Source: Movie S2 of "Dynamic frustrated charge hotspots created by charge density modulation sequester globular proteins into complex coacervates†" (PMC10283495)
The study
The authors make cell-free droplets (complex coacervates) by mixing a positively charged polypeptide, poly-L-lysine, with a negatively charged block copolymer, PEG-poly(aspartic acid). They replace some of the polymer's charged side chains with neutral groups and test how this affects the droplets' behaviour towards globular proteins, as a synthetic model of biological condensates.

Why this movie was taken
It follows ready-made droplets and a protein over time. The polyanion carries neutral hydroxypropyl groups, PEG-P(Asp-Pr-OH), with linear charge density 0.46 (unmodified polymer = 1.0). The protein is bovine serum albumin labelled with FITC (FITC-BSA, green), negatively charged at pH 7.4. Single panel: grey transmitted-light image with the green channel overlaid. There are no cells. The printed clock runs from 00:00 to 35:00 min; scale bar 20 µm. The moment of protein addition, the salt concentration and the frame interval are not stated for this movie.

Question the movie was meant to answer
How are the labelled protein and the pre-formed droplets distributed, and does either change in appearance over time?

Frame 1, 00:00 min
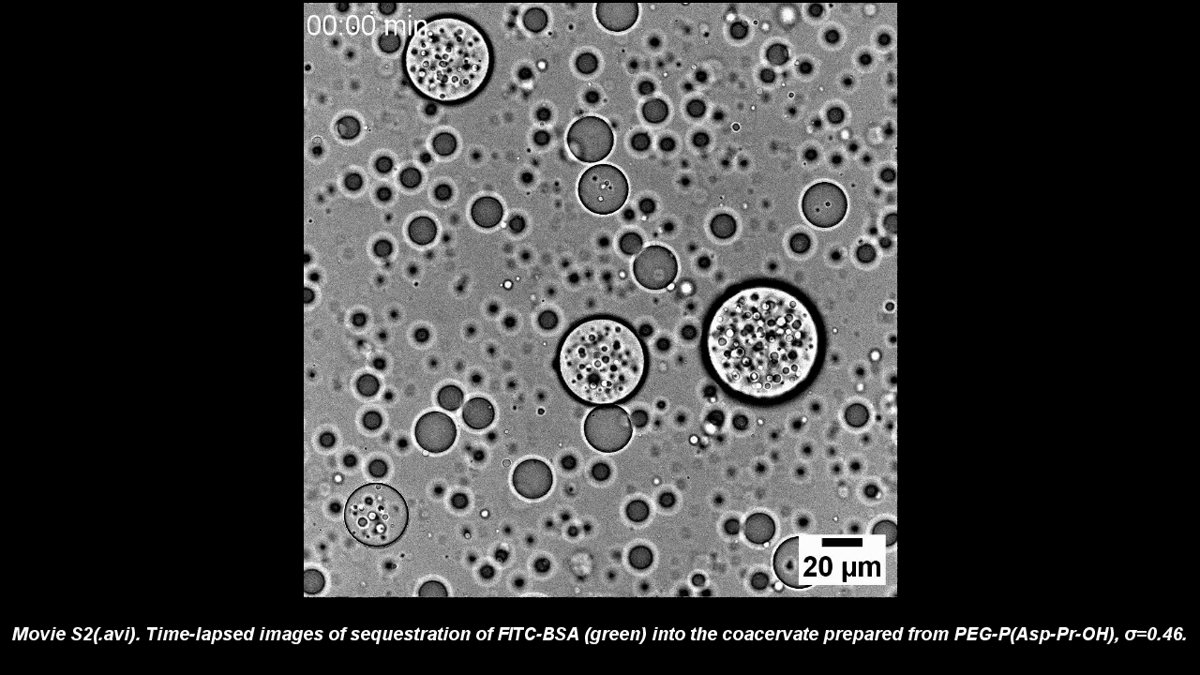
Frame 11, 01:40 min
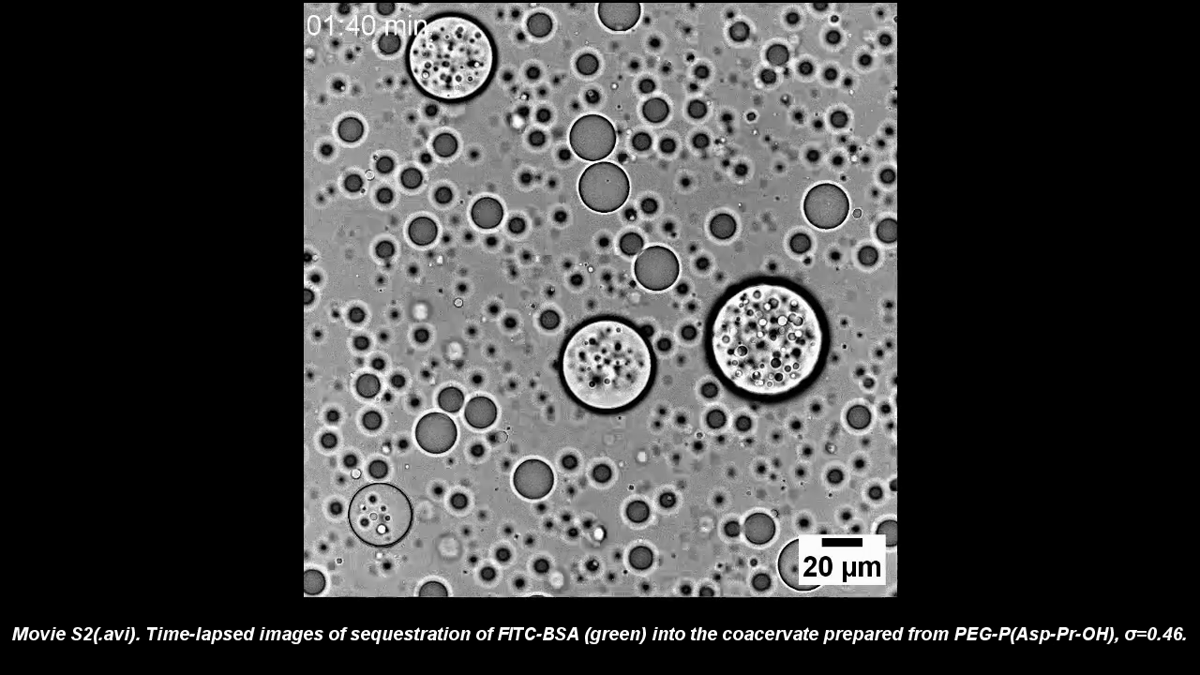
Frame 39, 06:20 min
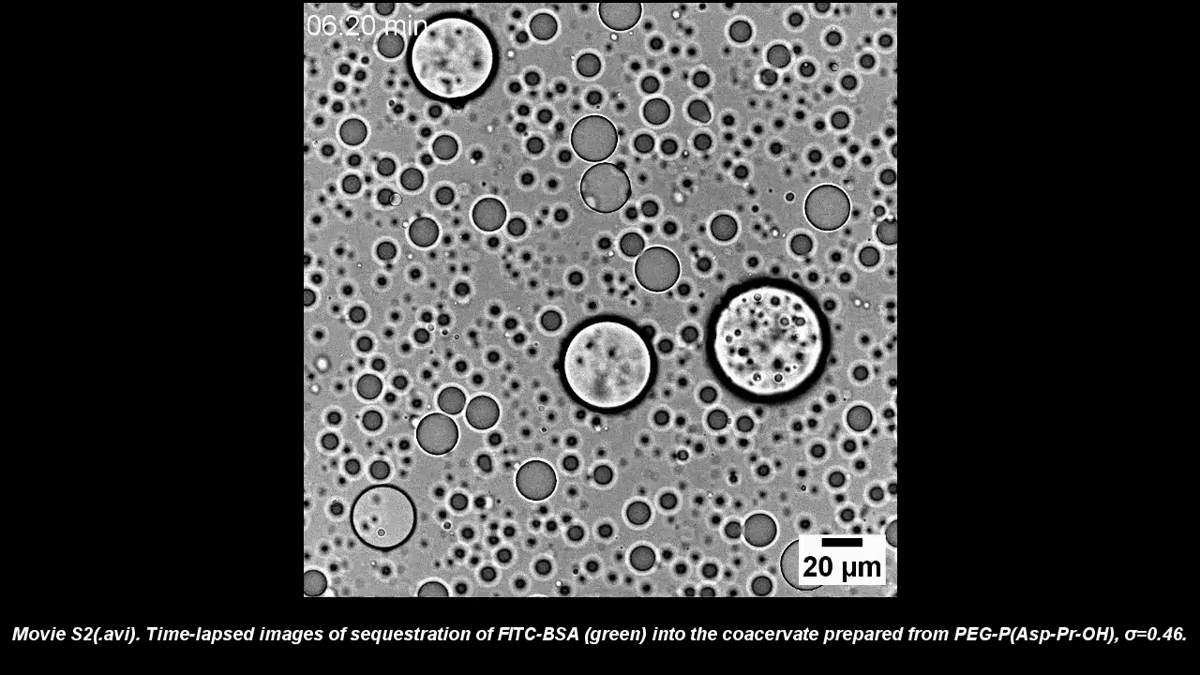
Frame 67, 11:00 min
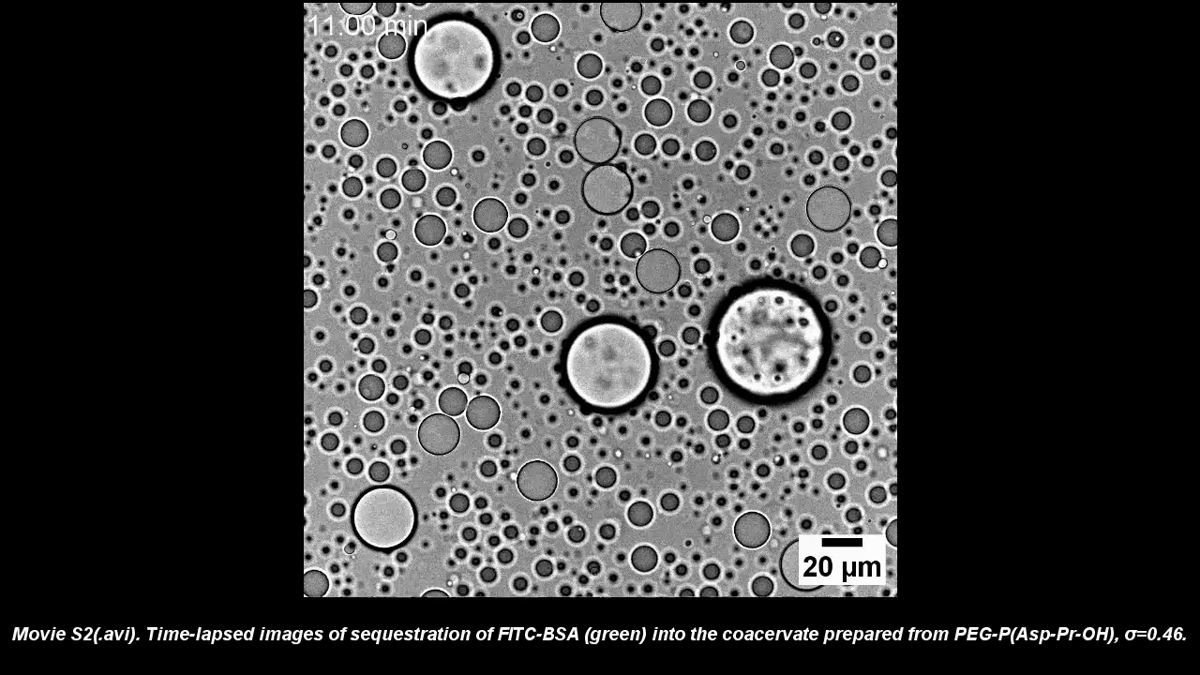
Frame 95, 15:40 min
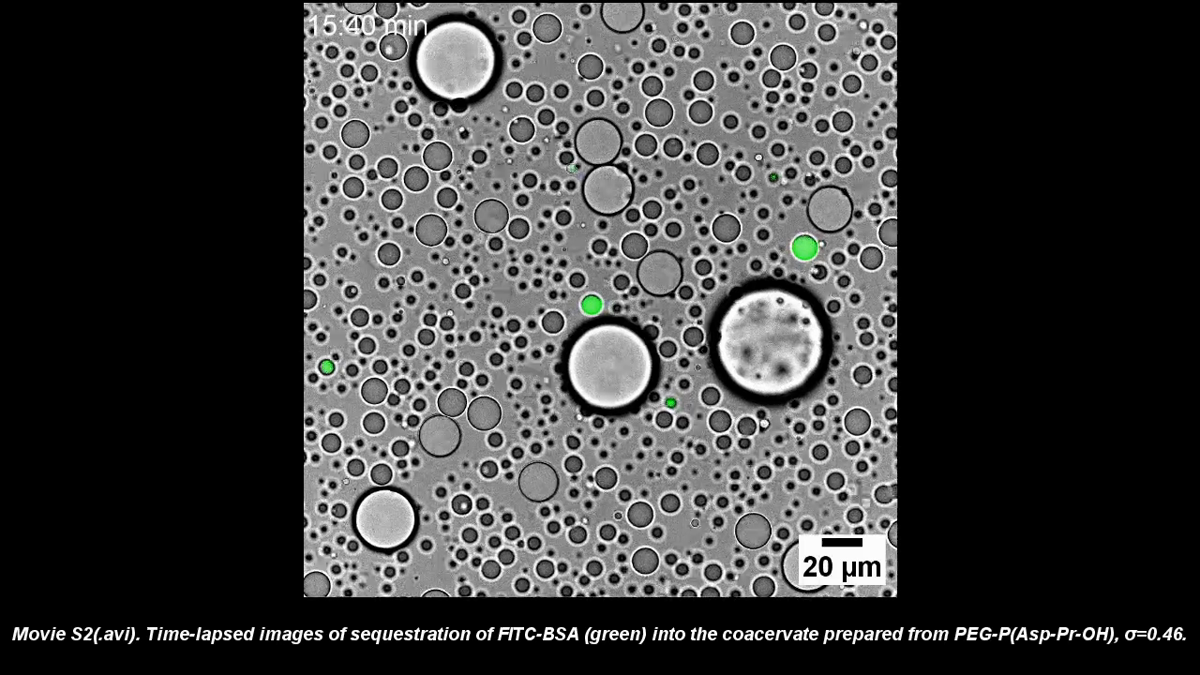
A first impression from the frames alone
Three contacts that held for over 20 minutes give way only after protein loading. All three pairs appear in contact or very close in the first frames. They fuse at 21:40 to 22:00, between 28:00 and 29:00, and at 34:20 to 34:40, all after label began spreading through the field at about 18:00. The notes treat these as separate late fusions; their shared history suggests a possible common trigger. BSA, net negative, could neutralise surface charge or rearrange the PEG-rich interface. Against this, film drainage and ageing would also produce late fusions, the central droplet fused at 01:00 and another pair at about 07:40 without visible label, and the lower-left pair never fuses. Three events cannot decide it.

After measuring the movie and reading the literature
Droplets fuse before protein signal is visible
Three neighbouring pairs of polymer droplets do fuse late in the movie, but about ten other fusions, one after more than seven minutes side by side, come before any protein signal is visible, so visible protein loading is not needed for fusion; whether it makes fusion more likely is untested.

The needed test, contact survival with and without protein, cannot be run: there is no protein-free movie, z-stack or surface-charge measurement, and my within-movie survival test left about half or more of the pairs unresolved. What follows shows only that visible loading is not required for fusion.

The three late fusions are real, 3 of 3: 21:40-22:00, 28:00-28:20 and 34:20-34:40. Their partners lie side by side from the first frame with nearly constant centre distances, but one focal plane cannot prove that they touch.

The wider claim, that contacts give way only after loading, fails in this movie. Ten fusions that I judge clear occur before any green is seen in the field at 12:00. One of them, lower right, had kept a 27-pixel centre distance from frame 1 to 46 before fusing at 07:40, with zero green in both partners.

Nor do the three pairs share a loading level. Green excess just before fusion was 6 and 1, then 51 and 41, then 70 and 71; the background late in the movie alone reads about 9, and a lower-left pair that had not fused read 53 and 57. Of 34 large near-touching pairs at frame 110 (32 detected, a check, plus two named pairs that the detector missed), 4 were seen to fuse by the end.

Several results cut the other way. Three of those four are the named pairs. The long unlabelled counterexample is a single pair, has a smaller member than any of the three, and held for under 8 minutes. An unlabelled contact of 20 minutes cannot exist here, since label spreads by 18. In S1 a long contact also fused only after label appeared, though a merging droplet is present there at 0 minutes. Green of exactly zero may hide protein below a display cut-off. Late fusions are undercounted because detection drops when contrast inverts, so I compare no rates.

My reading is ordinary coalescence, with the shared timing largely a result of choosing pairs that had survived. That selection argument, and any role for film drainage, neighbour fusion or PEG, is inference. A modest promoting effect of protein on large pairs remains open.

The paper does not discuss coalescence in the passages searched or in Figs 2-4; Figs 1, 5, 6 and supplementary figure pages were not seen. The nearest paper opened, PMC11053090, reports slow coalescence of lysine/aspartate droplets and charge neutralisation of a related coacervate by a negative protein. Nothing is established here beyond that.

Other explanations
1. BSA raises the chance of fusion, by neutralising surface charge or changing the PEG-rich interface (about 15%). For: order in time in 3 of 3 named pairs and one S1 pair; alpha-synuclein, a negative protein, abolishes the electrophoretic response of polylysine/polyglutamate droplets (PMC11053090). Against as a requirement: ten unlabelled fusions; little label in the first pair; about 30 of 34 large pairs unfused at the end. Surface charge was not measured.
2. BSA stabilises droplets (about 5%). The late clear count is low, but detection loss and depletion of early small pairs also explain that.
3. The pairs lie at different heights and do not touch until late. Contrast inverts at different times with size, so this cannot be excluded; it would make the 'held contact' apparent only (about 10%, and can coexist with the best explanation).
4. Repeated frames or focus drift imitate fusion. Rejected: in all three, two outlines become one larger outline and do not revert.

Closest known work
Nearest, opened in passages: PMC11053090. Lysine/aspartate coacervate droplets slowly coalesce through settling and Brownian motion without a field; charge is proposed to oppose fusion; alpha-synuclein neutralises polylysine/polyglutamate droplets. Same: related chemistry and charge logic. Different: no PEG block, no BSA, no test of contact survival against loading.
PMC9372540, opened in passages: coacervate droplets coalesce within minutes; transfer to deionised water gives an interface that blocks it. Same: interfacial barrier. Different: no client protein as trigger.
Abstract only: PMC8316449 (simulated surfactant clients stabilise droplets, the opposite sign) and PMC11788481 (simulated kinetic arrest of fusion), a check.
Left as new: nothing established. Client loading as a trigger for fusion of long-held contacts was not found in five searches, but this movie does not show it.

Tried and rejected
Hough counts caught halos and were replaced by signed-gradient voting. Survival in two windows (22-84: 36 pairs, 11 tracked to the end, 25 unresolved; 84-146: 52 pairs, 24 tracked, 28 unresolved) gave no usable rate; montages show fusions in both windows. The 28 automatic fusion candidates included false ones at edges, scale bar and large droplets, discarded by eye without a second scorer. The detector missed the third named pair's fusion, seen by eye. The 13-versus-8 split of the first draft is withdrawn.

